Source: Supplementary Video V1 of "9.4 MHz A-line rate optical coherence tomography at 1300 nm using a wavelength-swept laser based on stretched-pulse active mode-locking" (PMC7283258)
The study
The authors build a very fast optical coherence tomography (OCT) system, which maps light scattered back from different depths in tissue, and try it on rat brain and on the living Xenopus embryo heart.

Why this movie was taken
It is the test of video-rate 3D imaging on a moving organ. A Xenopus embryo (stage 40–50) was anaesthetised with tricaine and mounted upside down on an acrylic block. There is no dye or fluorescent marker; grey level reports OCT signal, brighter where more light is scattered back. Single panel: a 3D volume rendering of the heart region in coronal view; the matching figure view is cut open at a chosen plane. Each volume is 360 A-lines × 360 B-scans over about 1 mm × 1 mm. 30 volumes per second, played in real time, for about 10 s. No clock, scale bar or structure labels are visible in the two frames checked. Identification rests on the caption and file order.

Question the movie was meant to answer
What can be seen of the heart's internal structures and contents in this view, and how do they move and change over time?

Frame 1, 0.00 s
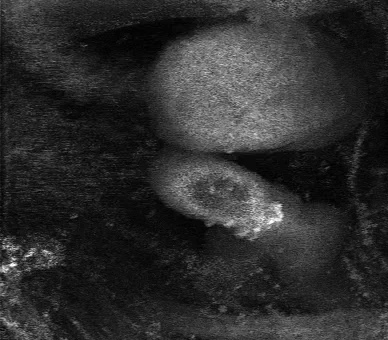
The tadpole heart is a pump of two thin-walled atria, one spongy ventricle and an outflow tract, beating inside a fluid-filled pericardial cavity. In Xenopus generally, the atria fill from the veins and empty into the ventricle, which drives blood into the outflow tract while valves limit backflow. Nucleated red cells scatter light strongly, so both blood and muscle can be bright here, while clear fluid stays dark. Imaging 30 volumes per second should sample each beat several times, testing whether chamber filling, emptying and wall motion can be followed in 3D. Tricaine quiets the body and can also slow the heart.

At this instant the largest compartment is rounded and evenly scattering, as expected of a blood-filled chamber, probably the ventricle, although a distended atrium is possible. Beside it lies a smaller, oblong compartment with a thick scattering rim around a darker core holding a few bright specks. This could be the outflow tract with valve or cushion tissue, or another chamber cut obliquely; its ragged, very bright end may be dense tissue or an effect of the cut. The dark space around both fits pericardial fluid, and the thin line to one side is probably pericardium or body wall. The large chamber looks full, but one frame cannot fix the cardiac phase.

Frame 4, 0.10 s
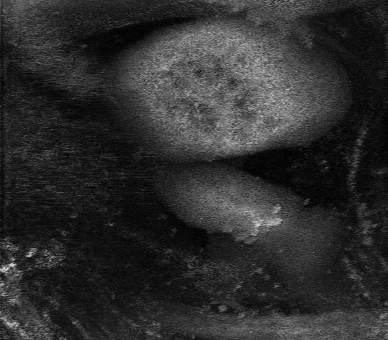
The large chamber is probably the ventricle filling and nearing its fullest. Its nearly uniform interior opens into several dark pockets separated by brighter strands, and its outline spreads to one side. This matches the trabeculated ventricle known from Xenopus: as the muscle strands move apart, blood enters the spaces between them. Those spaces may look dark because moving blood blurs the OCT signal or scatters less than muscle. My earlier reading of this chamber as full therefore looks wrong; the even texture more likely marked a ventricle only partly filled, with its trabeculae still close together.

The smaller compartment does the opposite, its dark lumen closing within one volume (0.03 s) before the whole body dims. That fits an outflow tract narrowing after ejection, although an atrium emptying into the ventricle would also fit. Most pockets are open by 0.07 s, and little changes afterwards. Some of this could be the heart shifting through the cut plane, including the dimming. The ragged bright end stays put, suggesting anchored tissue rather than passing blood.

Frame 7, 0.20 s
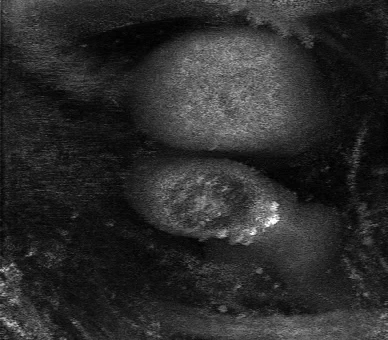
The large chamber now contracts, strengthening the case that it is the ventricle. Its dark pockets shrink first, leaving one small central pocket at 0.17 s and an almost even texture by 0.20 s, while its side bulge draws in and fluid-filled space opens around it. Trabecular muscle is probably shortening and squeezing blood from the spaces between the strands.

The smaller compartment responds slightly later: it barely changes at 0.13 s, swells and brightens by 0.17 s, then opens a dark, speckled lumen inside a brighter rim. An outflow tract distended by ejected blood would do this, with the specks being blood cell clusters or valve tissue. An atrium filling from the veins during ventricular contraction fits equally well, because no connection is visible. Out-of-plane motion may contribute, but these opposite changes, with most surrounding tissue steady, argue against simple whole-heart drift.

The even texture recalls 0.00 s, but the ventricle is now narrower and the smaller compartment larger, so this is a different phase and the beat is not yet complete.

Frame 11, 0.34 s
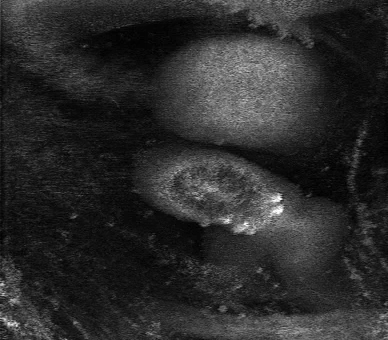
The ventricle finishes contracting and then stays contracted. Its last central pocket disappears by 0.23 s, its side draws in further until about 0.27 s, and the even texture then persists, as expected if the trabeculae are held tightly together with little blood between them.

The smaller compartment meanwhile stays full and shifts toward the space the ventricle has vacated. Its coarse specks rearrange from one volume to the next inside a darker lumen, which favours clusters of blood cells swirling past over fixed valve tissue. By 0.34 s the lumen is more compact and the rim thicker, possibly the start of wall contraction, though a shifted cut could look similar. Prolonged filling during ventricular contraction suits an atrium, but an outflow tract holding ejected blood remains possible.

The ventricle has not reopened by 0.34 s and is still clearly smaller than at 0.00 s, so one beat lasts longer than a third of a second.

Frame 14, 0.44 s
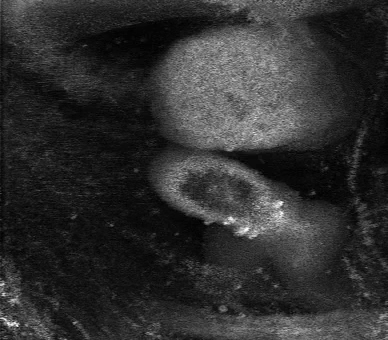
The ventricle leaves its contracted state and begins to relax. Its outline changes little until 0.37 s, then widens clearly by 0.40 s and spreads into the fluid space beside it. A thin dark cleft appears deep in the muscle at 0.40 s and remains as a faint patch at 0.44 s, probably the first gap between separating trabeculae. The wall expands before large pockets open, so blood may first enter spaces too fine to resolve, although movement through the cut plane could also enlarge and brighten it.

The smaller compartment draws in modestly as the ventricle widens. Its bright specks thin out and a sharper, thick rim surrounds a darker lumen, suggesting that echogenic blood is leaving or slowing. This thick wall and gradual narrowing favour an outflow tract recoiling after ejection, but an atrium starting to empty is not excluded.

Both compartments now closely resemble their 0.00 s state, so one beat takes about 0.44 s or slightly longer, a little over two beats per second.

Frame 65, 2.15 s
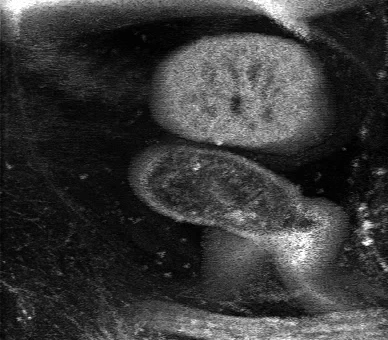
The heart keeps its steady two-step rhythm, but this section shows more of the ventricle's spongy wall. A cleft network persists through contraction, where at 0.44 s there was only a faint patch. That more likely reflects a cut moving deeper than remodelled muscle, so my reading of even texture as complete closure now looks wrong.

The latest beat is asymmetric. The ventricle fills over about 0.2 s, its trabeculae separating into elongated pockets by 1.95 s, then contracts within about 0.1 s and holds its small size to 2.15 s. The smaller compartment narrows during filling and swells as the ventricle contracts, its bright specks, probably blood cells, rearranging.

The small compartment now continues toward a bright, narrowed neck. With its thick rim, this favours an outflow tract passing blood onward, though an atrium remains possible without a visible connection to the ventricle. The repeated cycles support about 0.46 s per beat, or 2.2 beats per second.

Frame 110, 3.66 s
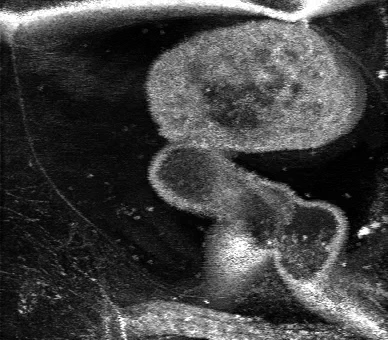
The heart is probably sending blood from the conus (near outflow tract) into a second, thin-walled compartment. A deeper section reveals this compartment where I had placed a solid, ragged end; I probably misread its tangentially cut wall as anchored tissue. It is small and mostly dark while the ventricle is full, then widens and fills with bright specks, probably blood cells, as the ventricle contracts. This makes an atrium unlikely here, although the opening from the ventricle remains unseen.

The ventricle is largest at about 3.29–3.32 s. Most of its shrinkage takes about 0.1 s, turning its spaces into parallel slits between trabeculae, and it is smallest near 3.56 s. By 3.66 s it is refilling, with a speckled central cavity. A dim crescent beside it recedes when the ventricle is full and broadens while it is small. The axial view of the same heart shows a thin-walled sac dorsal to the ventricle, so the crescent is probably an atrium filling behind it.

The conus swells during ejection, then narrows as bright internal tissue partly divides its lumen. In Xenopus the conus contains a spiral valve, so this may be valve tissue closing against backflow, though movement through the section could contribute. The rhythm is about 0.46 s per beat.

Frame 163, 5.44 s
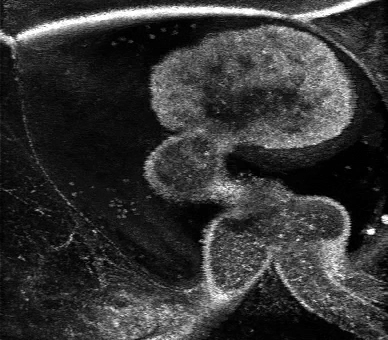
The ventricle is driving blood through the conus into what is probably the forked truncus, which supplies the paired arterial arches. A deeper section now shows two thin-walled, speckled branches meeting at the end of the conus, one continuing into a long vessel. The bright mass still present at 3.66 s was therefore probably the second branch's wall, grazed by the cut, and not part of the compartment I described then.

The last beat runs in sequence. The dim crescent, probably an atrium, withdraws by 5.10–5.17 s while the ventricle is at its largest around an open central cavity. The ventricle then shrinks mostly between 5.17 and 5.23 s, and the crescent reappears and slowly broadens. The conus swells and its wall thins by 5.27 s, then it narrows and thickens by 5.44 s as the ventricle refills. The shorter truncal branch is narrowest near 5.13–5.20 s and widens by 5.27–5.31 s, its outer wall moving about a tenth of its width. It therefore probably stretches with the ejected blood, though a shift through the section could add to this. A curved line crosses the conus–truncus junction near 5.07–5.20 s and is lost during ejection, consistent with a valve leaflet. The beat remains about 0.46 s.

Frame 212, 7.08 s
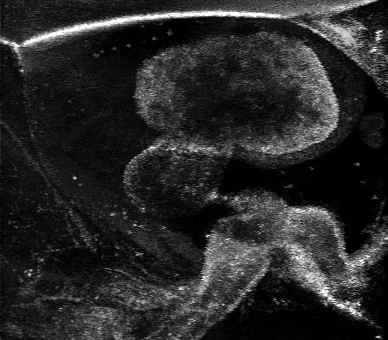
An atrium is probably emptying into the refilling ventricle in this section. From 6.71 to 6.88 s the dim, thin-walled crescent beside the ventricle broadens. It then collapses by 6.95–6.98 s, just as the ventricle opens into a broad cavity. The axial view places this sac dorsal to the ventricle. A round, sharply edged dark space also forms inside the thick muscle at 6.81 s and enlarges to 6.91 s before merging into that cavity. It could be the atrioventricular inlet, with fast inflow washing out the OCT signal, or the atrial roof bulging up under the ventricle; no valve leaflet is identifiable. The ventricle then shrinks mainly between 7.01 and 7.08 s, and the crescent returns.

The conus is broad and thin-walled at 6.64–6.71 s, narrows, brightens and pulls away from the truncus by 6.81–6.85 s as the ventricle refills, and is broad again by 7.08 s. This supports delayed conus contraction. The truncal branches shift only slightly, about 3% of the ventricle's filled width, perhaps because this section passes closer to their attached side. The branch that looked like a closed sac at 5.44 s continues as a vessel, so its rounded end came from the section. The beat remains about 0.46 s.

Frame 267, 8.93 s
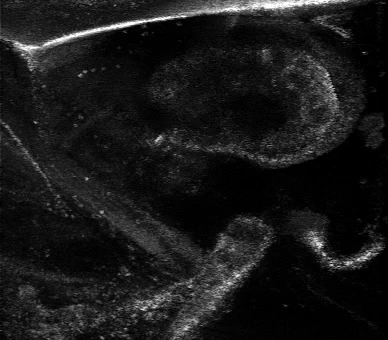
The atrium and ventricle fill and empty in turn, and the section now lies deep enough to cut the atrium's thin outer wall. The rounded outer outline grows slowly from 8.46 to 8.72 s while the ventricle is small, then collapses by 8.79–8.83 s as the ventricle spreads to its broadest. By 8.93 s the ventricle is compact again and the outer outline has returned. This alternation fits an atrium filling during ventricular contraction and then squeezing its blood onward. Overlying blood and muscle probably shadow this depth, so darkness no longer means empty. The round dark cavity persists while the ventricle is small, so fast inflow alone cannot explain it; it is probably a lasting space at the inlet or under the atrial roof. No inlet valve is identifiable.

The conus is a small bright knob at 8.66–8.72 s, then a broad speckled lumen by 8.76–8.83 s. It broadens before the ventricle shrinks, so part of this change is probably the heart tilting back into the section. A thin line at its ventricular border at 8.86 s could be a valve leaflet or simply the shared wall.

The truncal branches no longer meet because the section has passed their junction. One keeps nearly constant width through the beat; the other is reduced to a curved wall, perhaps where pericardium folds onto the vessel.

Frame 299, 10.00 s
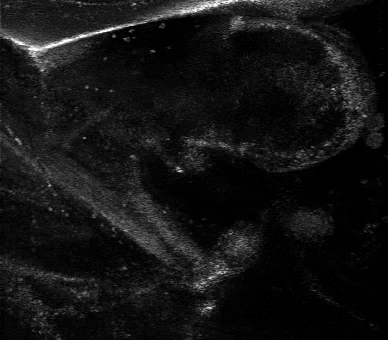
At 10.00 s the atrium is filling and the ventricle is near the end of its contracted phase. The rounded outline that dominates this deep section is best read as the thin atrial wall, because the axial view shows a sac dorsal to the ventricle at this depth. It is broadest near 9.60–9.63 s and collapses within about 0.1 s, by 9.70–9.73 s, as the ventricle's far margin spreads outward. It reappears by 9.80 s and then widens slowly to 10.00 s. Fast atrial emptying followed by slow refilling would produce this. The bright band inside the wall at 9.80–9.83 s could be the base of the contracted ventricle grazed by the section. A faint curved border inside the outline at 9.66–9.73 s could be a closing inlet valve, but a fold or the septum between chambers is as likely. Darkness here cannot measure emptying, because blood and muscle above cast shadow.

The conus shows bright, probably blood-filled contents at 9.66–9.73 s and narrows to a knob by 9.90 s, so it still empties after the ventricle. The deeper section cuts one truncal branch to a stub. The rounded body beside it keeps its place and size through the beat, so it is probably a fixed structure deeper than the heart rather than a pulsing vessel. The rhythm stays near 0.46 s, with no visible slowing.

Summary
The Xenopus heart drives blood in series from a thin-walled atrial sac, through a spongy ventricle and a contractile conus, into the forked truncus. It beats steadily about every 0.46 s (2.2 beats per second) throughout. As the ventricle relaxes, its trabeculae separate and open spaces between them (0.10 s, 1.95 s). They then press together during a contraction lasting about 0.1 s (2.15 s, 5.17–5.23 s). The atrium appears as a dim crescent that broadens while the ventricle is small and collapses as it fills (5.10–5.17 s, 6.88–6.98 s). The conus swells as the ventricle ejects, then narrows gradually and is smallest as the ventricle starts to refill (3.42–3.63 s, 6.81–6.85 s).

The section moves deeper, so slow changes show anatomy rather than development. It reveals ventricular muscle first, the truncal branches from 3.66 s, a broad ventricular cavity near 7 s, and the atrial wall with shadowed deep structures by 10.00 s. The compartment I first thought might be an atrium is best read as the conus. The truncal branches narrow slightly before ejection and widen with it at about 4–6 s.

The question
The movie answers this largely. It shows ventricular trabeculae (2.15 s), the ventricular cavity, conus and truncal branches (7.08 s), pericardial fluid, and speckled contents that are probably blood cells. The axial view of the same heart confirms a thin-walled atrial sac dorsal to the ventricle, which explains the crescent and the large rounded outline near 9–10 s; left and right atria cannot be told apart. Atrium, ventricle and conus move in a fixed order, with no visible slowing. A valve leaflet is only suggested at the conus–truncus junction (5.07–5.20 s), and no inlet valve is identified. Flow direction is inferred from the changing chamber shapes and known anatomy. Ejected volume cannot be measured, because this view shows one changing section and deep darkness can be shadow rather than emptying, most clearly at 10.00 s. In other work, tricaine-anaesthetised stage 46 embryos beat about 2.8 times per second [PMC4836076], so this rate is somewhat slow; temperature, stage or anaesthetic depth could explain the difference.

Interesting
The atrial crescent grows slowly for about 0.3 s and collapses within about 0.1 s, when the ventricle reaches its largest size (6.88–6.98 s, 9.63–9.73 s). Active atrial contraction probably completes ventricular filling. I am fairly confident of the alternation, less so of how much filling it supplies, because the whole heart also tilts through the section. Segmenting both chambers in the full volumes would decide.

The conus narrows after the ventricle and is smallest as the ventricle begins to refill. It may prolong outflow and help block backflow. I am fairly confident of the delay, less so that it is active contraction rather than recoil. Calcium imaging alongside OCT, or local block of conus muscle, would test this.

One truncal branch changes width by about a tenth each beat near 5.2 s, narrowing slowly and widening quickly as the ventricle ejects. An elastic vessel that stores and releases ejected blood would do this, but the heart could also tug it through the section. Confidence is moderate; measuring flow with Doppler OCT and tracking the vessel in 3D would decide.

